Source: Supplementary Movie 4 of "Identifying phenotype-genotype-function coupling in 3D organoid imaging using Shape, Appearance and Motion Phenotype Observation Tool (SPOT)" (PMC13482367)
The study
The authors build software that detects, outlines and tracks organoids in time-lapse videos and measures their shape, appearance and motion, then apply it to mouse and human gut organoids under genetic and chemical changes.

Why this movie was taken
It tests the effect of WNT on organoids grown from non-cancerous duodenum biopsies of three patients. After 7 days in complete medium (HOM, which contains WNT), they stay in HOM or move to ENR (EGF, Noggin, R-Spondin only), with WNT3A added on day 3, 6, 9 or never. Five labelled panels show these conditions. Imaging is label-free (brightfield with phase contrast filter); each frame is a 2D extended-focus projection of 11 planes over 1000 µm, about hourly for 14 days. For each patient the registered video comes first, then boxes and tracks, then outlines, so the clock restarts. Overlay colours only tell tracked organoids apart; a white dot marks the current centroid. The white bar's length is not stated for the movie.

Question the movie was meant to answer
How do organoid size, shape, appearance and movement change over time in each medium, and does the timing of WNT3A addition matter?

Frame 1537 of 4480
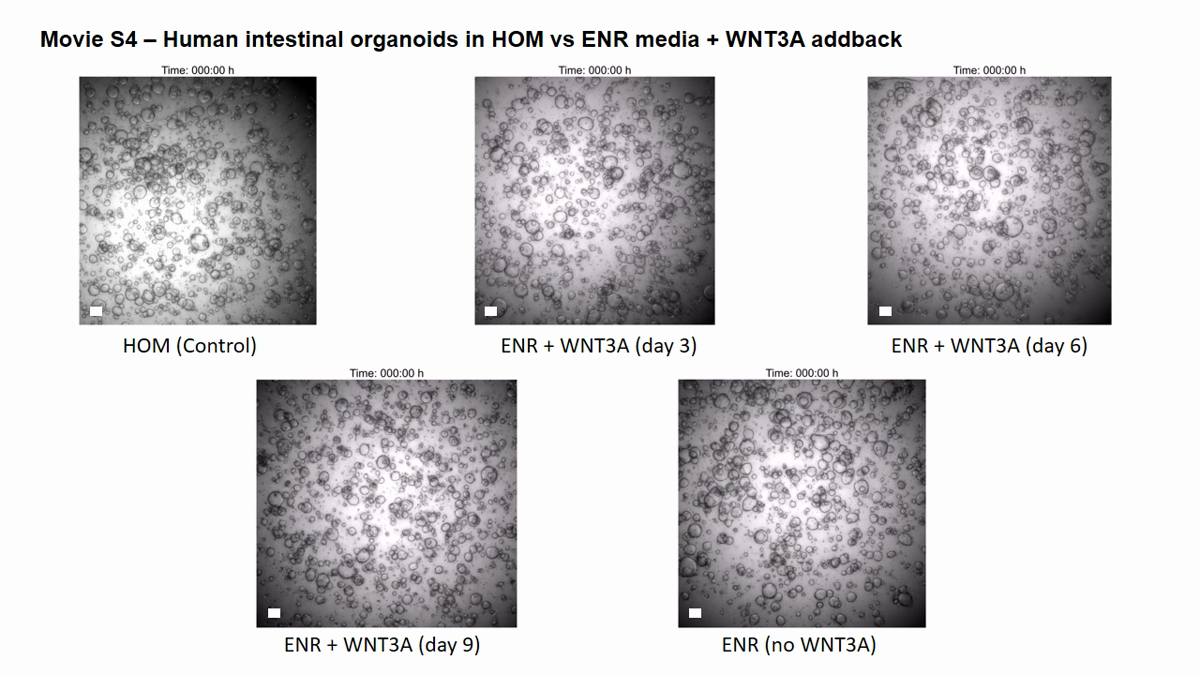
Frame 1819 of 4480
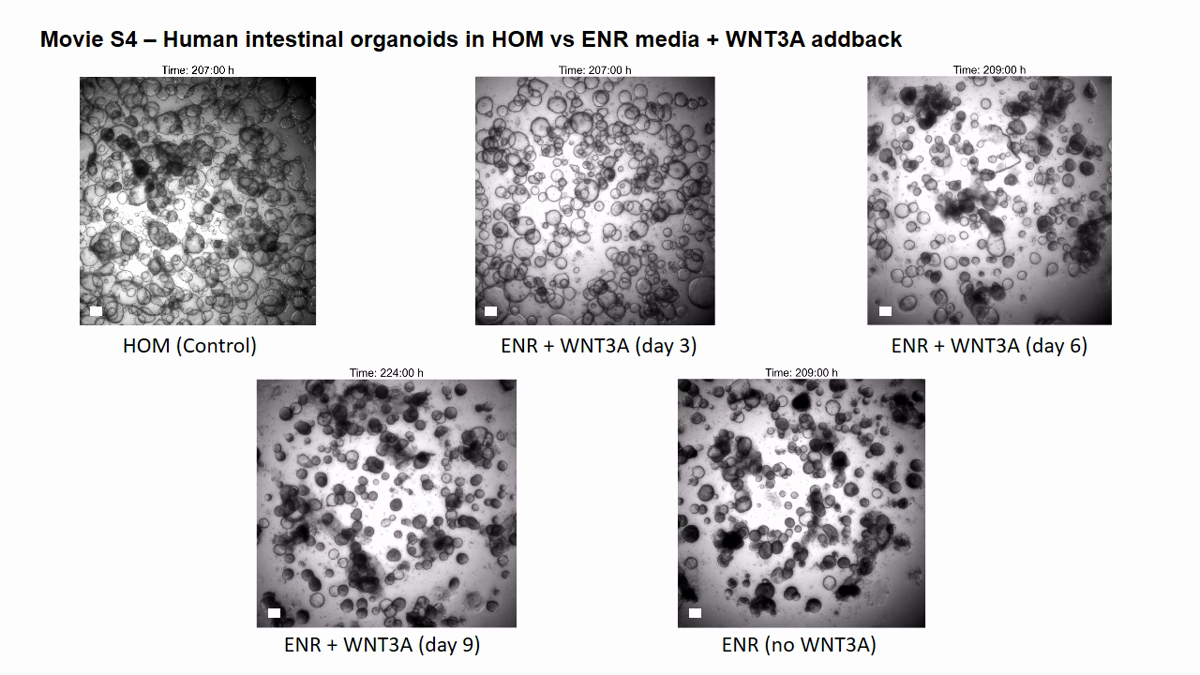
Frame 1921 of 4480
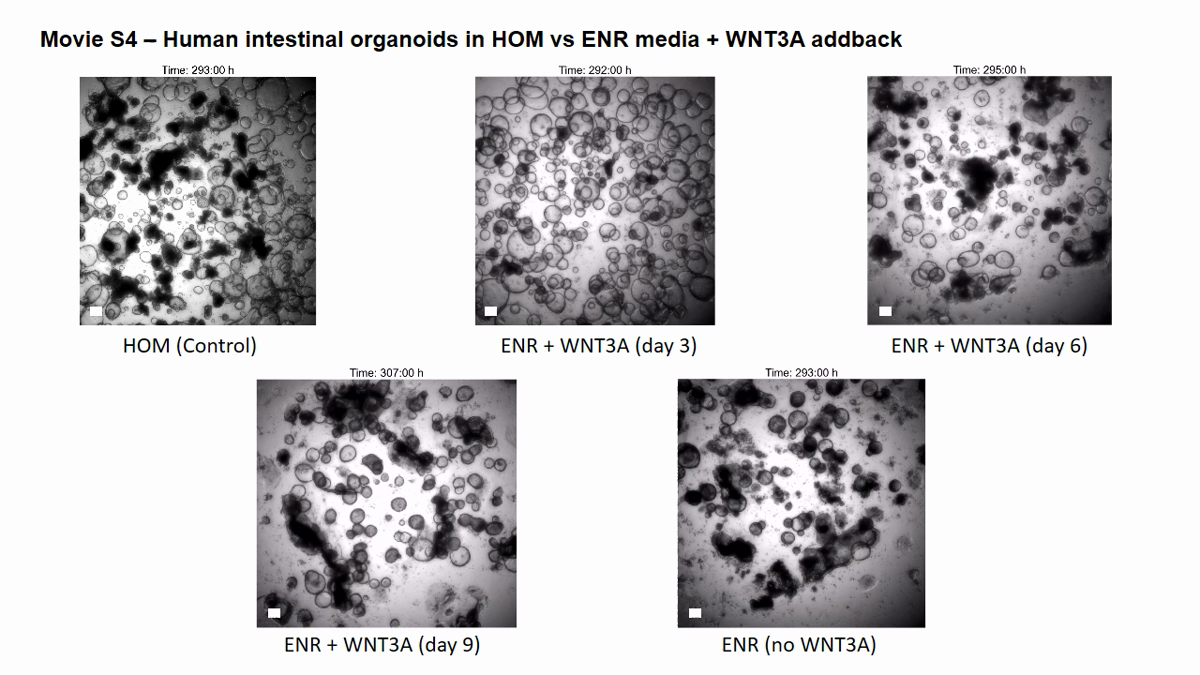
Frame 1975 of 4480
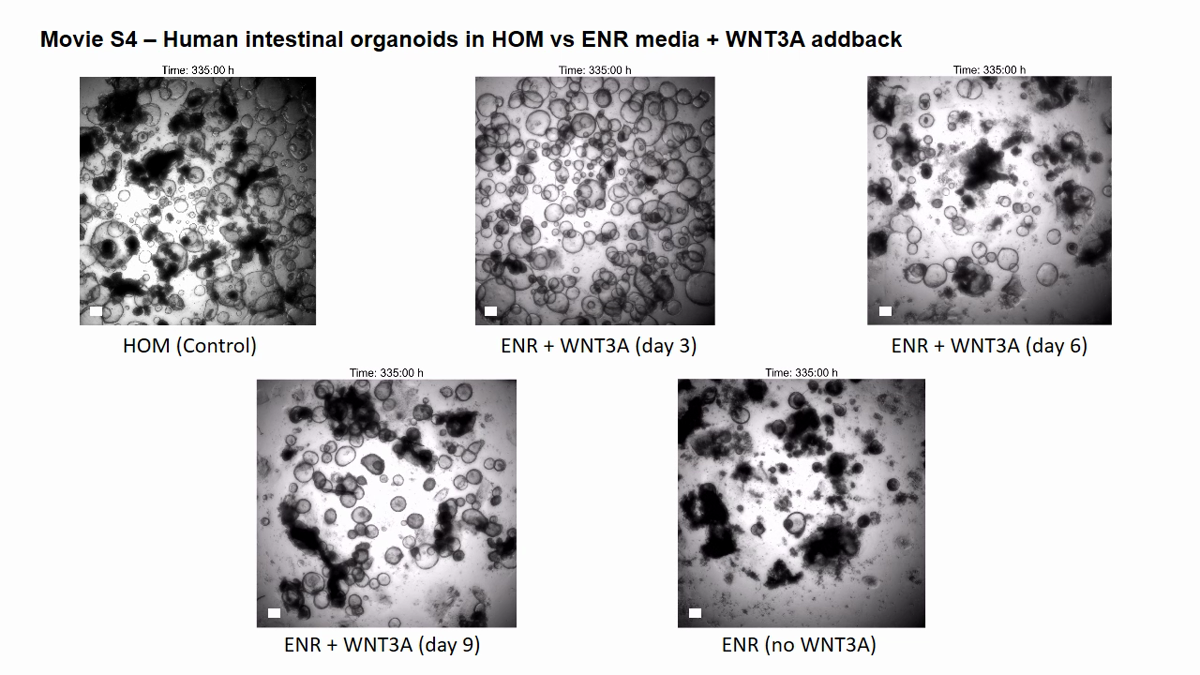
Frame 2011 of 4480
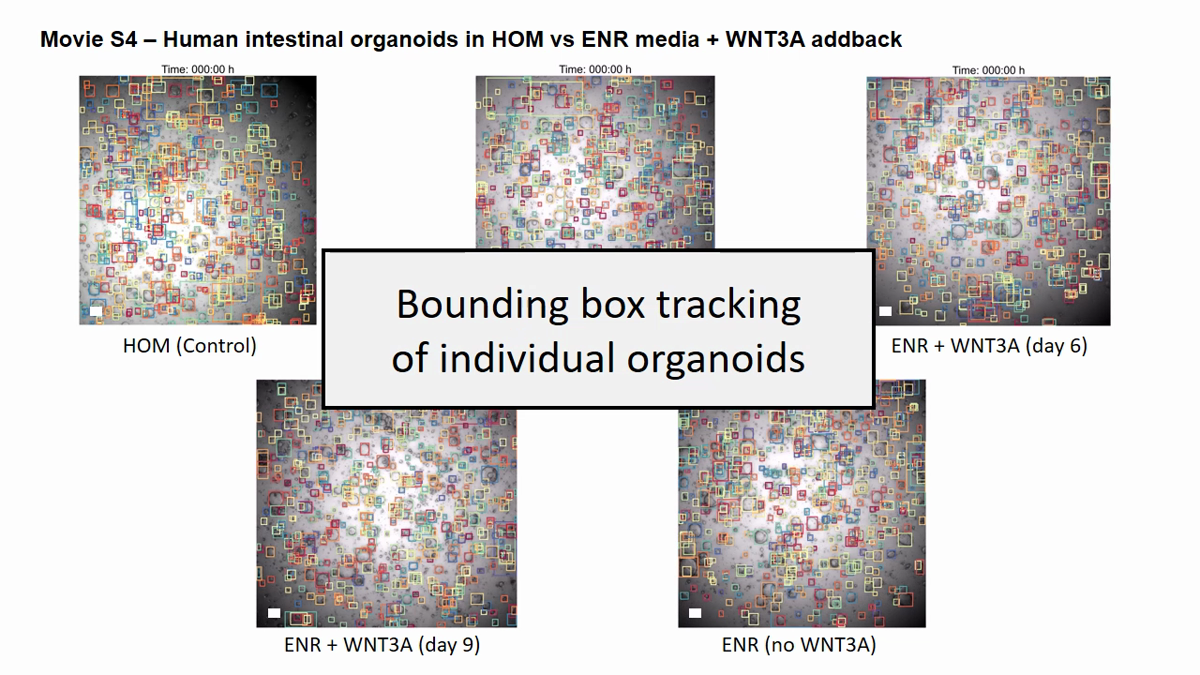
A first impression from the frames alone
Epithelium kept in WNT fails in a spreading, crowd-centred wave, while the day 3 well outlasts it. Seen: the HOM well is mostly clear at 182 h, has a dark patch in its crowded part at 207 h and many opaque bodies by 247 h; clear cysts persist along one side. The ENR plus day 3 WNT3A well remains mostly clear and inflated to 335 h. The earlier summary also reports crowded-middle failure in Patient 1, and none en masse in sparse Patient 3. Inference: early growth under continuous WNT may exhaust local nutrients or oxygen, or dying organoids may release signals or proteases that recruit neighbours. A three-day WNT gap could prolong culture life by delaying crowding. Donor and density change together.

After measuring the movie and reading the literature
Crowded gut organoid wells collapse from the inside
In two of three filmed wells kept in full growth medium, the two crowded ones, clear gut organoids darkened and shrank within about a day, starting in the interior; overcrowding is the likely but untested cause.

First the limits: nothing in this movie measures oxygen, pH, nutrients or death, only one well per donor and condition is shown, and the tests for a travelling wave and for local crowding came out weak.

Organoids in the rich medium HOM are the control, and the text says they grew and stayed round. In 2 of 3 HOM wells here they do not. In Patient 2, clear overlapping cysts fill the well until about 194 h. A dark patch appears above and left of centre, and by 213-222 h much of the interior has shrunk into opaque bodies, while cysts on the right stay clear. Dark pixels rise from 0.036 at 200 h to 0.109 at 215 h. Patient 1 does the same near 104-131 h, with later episodes further out. The 3 day 3 wells and the sparse Patient 3 HOM well stay mostly clear. The collapse is real and not display scaling.

'Wave' goes too far. Neighbouring areas fail at only marginally more similar times than shuffled ones (p about 0.04). Distance from the centre keeps a weak link after allowing for illumination and texture (0.15 and 0.28). The radius of new failures grows in Patient 2 but not in Patient 1. Local density hardly predicts failure time.

Abrupt brightness drops, in 11 to 14 of 15 wells at four later times, suggest medium changes. The first collapse begins before one in 2 of 2 wells and new failures decline after it. That fits spent medium, but Patient 1's second episode starts together with a drop, which does not.

The source paper already shows the density comparison. In Supplementary Figure 5a, low-density HOM wells are less or later affected than high-density ones in 3 of 3 donors, though medium and high are not clearly ordered in two, and low-density wells still fail in two. Supplementary Figure 5d plots the irregular cluster rising in HOM. The text I read does not discuss this for HOM.

A protocol warns that dense plating increases cell death at the dome core, and diffusion limits in domes are documented. Ordinary overcrowding is the best account, at about 60%. Darkening also occurs earlier in less crowded ENR wells, so crowding is one route among several. Credit for the day 3 well's survival cannot go to a WNT gap, because the media differ in many factors and those wells look less crowded. The useful remainder is a caution: late, crowded HOM wells are failing controls.

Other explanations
(1) Age- or line-dependent exhaustion or differentiation in HOM, independent of neighbours, about 20%: low-density D fails by day 9 and low E by day 14. Against: later at low density in 3 of 3 donors; interior start.
(2) Neighbour-to-neighbour spread by released signals or proteases, about 10%: the patch grows and clustering is p about 0.04, but a supply gradient predicts the same, many foci appear within one or two kept frames (6.5 h apart), and Patient 1 shows no measured advance.
(3) Medium-change shock or disturbance, about 10%: Patient 1 change peaks at 168, 220 and 290 h coincide with brightness drops; against as initiator, 2 of 2 first collapses start before the drop.
(4) Display or illumination artefact: excluded as main cause. Organoids shrink and clump, and day 3 wells with similar brightness steps do not. The bright centre does make early darkening easier to see, which favours an apparent interior start.
(5) WNT duration itself: not separable. HOM differs from ENR+WNT3A in many factors, and by eye the day 3 wells are less crowded.

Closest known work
PMC9285512 (opened), nearest: human intestinal organoid protocol; plating too densely increases cell death at the core of the dome; darkening also marks differentiation and shedding. Same: dense plating, core failure. Left over here: an hourly-movie time course of about a day, and its place relative to inferred medium changes, in 2 wells.
PMC10300005 (opened): domes limit diffusion; larger organoids at edge, small dense ones in core. Same: centre-edge gradient. Differs: growth and morphology, no collapse kinetics.
PMC13482367 (source, opened): HOM density snapshots in Supp. Fig. 5a; no spatial or timing analysis.
PMC10060271 (abstract only): label-free organoid monitoring, not about crowding.

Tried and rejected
Radial dark-pixel fractions did not recover the Patient 1 disc seen by eye; shaded edges and crowded background bias the threshold, so that null is weak and the tile measures may be insensitive. Two density proxies: weak, nil or wrong sign. Front-radius test: advance in Patient 2 only. Repeated frames: only at segment starts and ends. Tracked and outlined segments give extra time points: Patient 2 collapse visible at 210-212 h, but overlays prevent measurement. Five literature searches found no paper on an inter-organoid collapse wave, which does not prove absence. Not done: hourly frames (every 8th kept), organoid-level tracking, Supplementary Movies 2 and 3 (mouse, not this medium comparison).

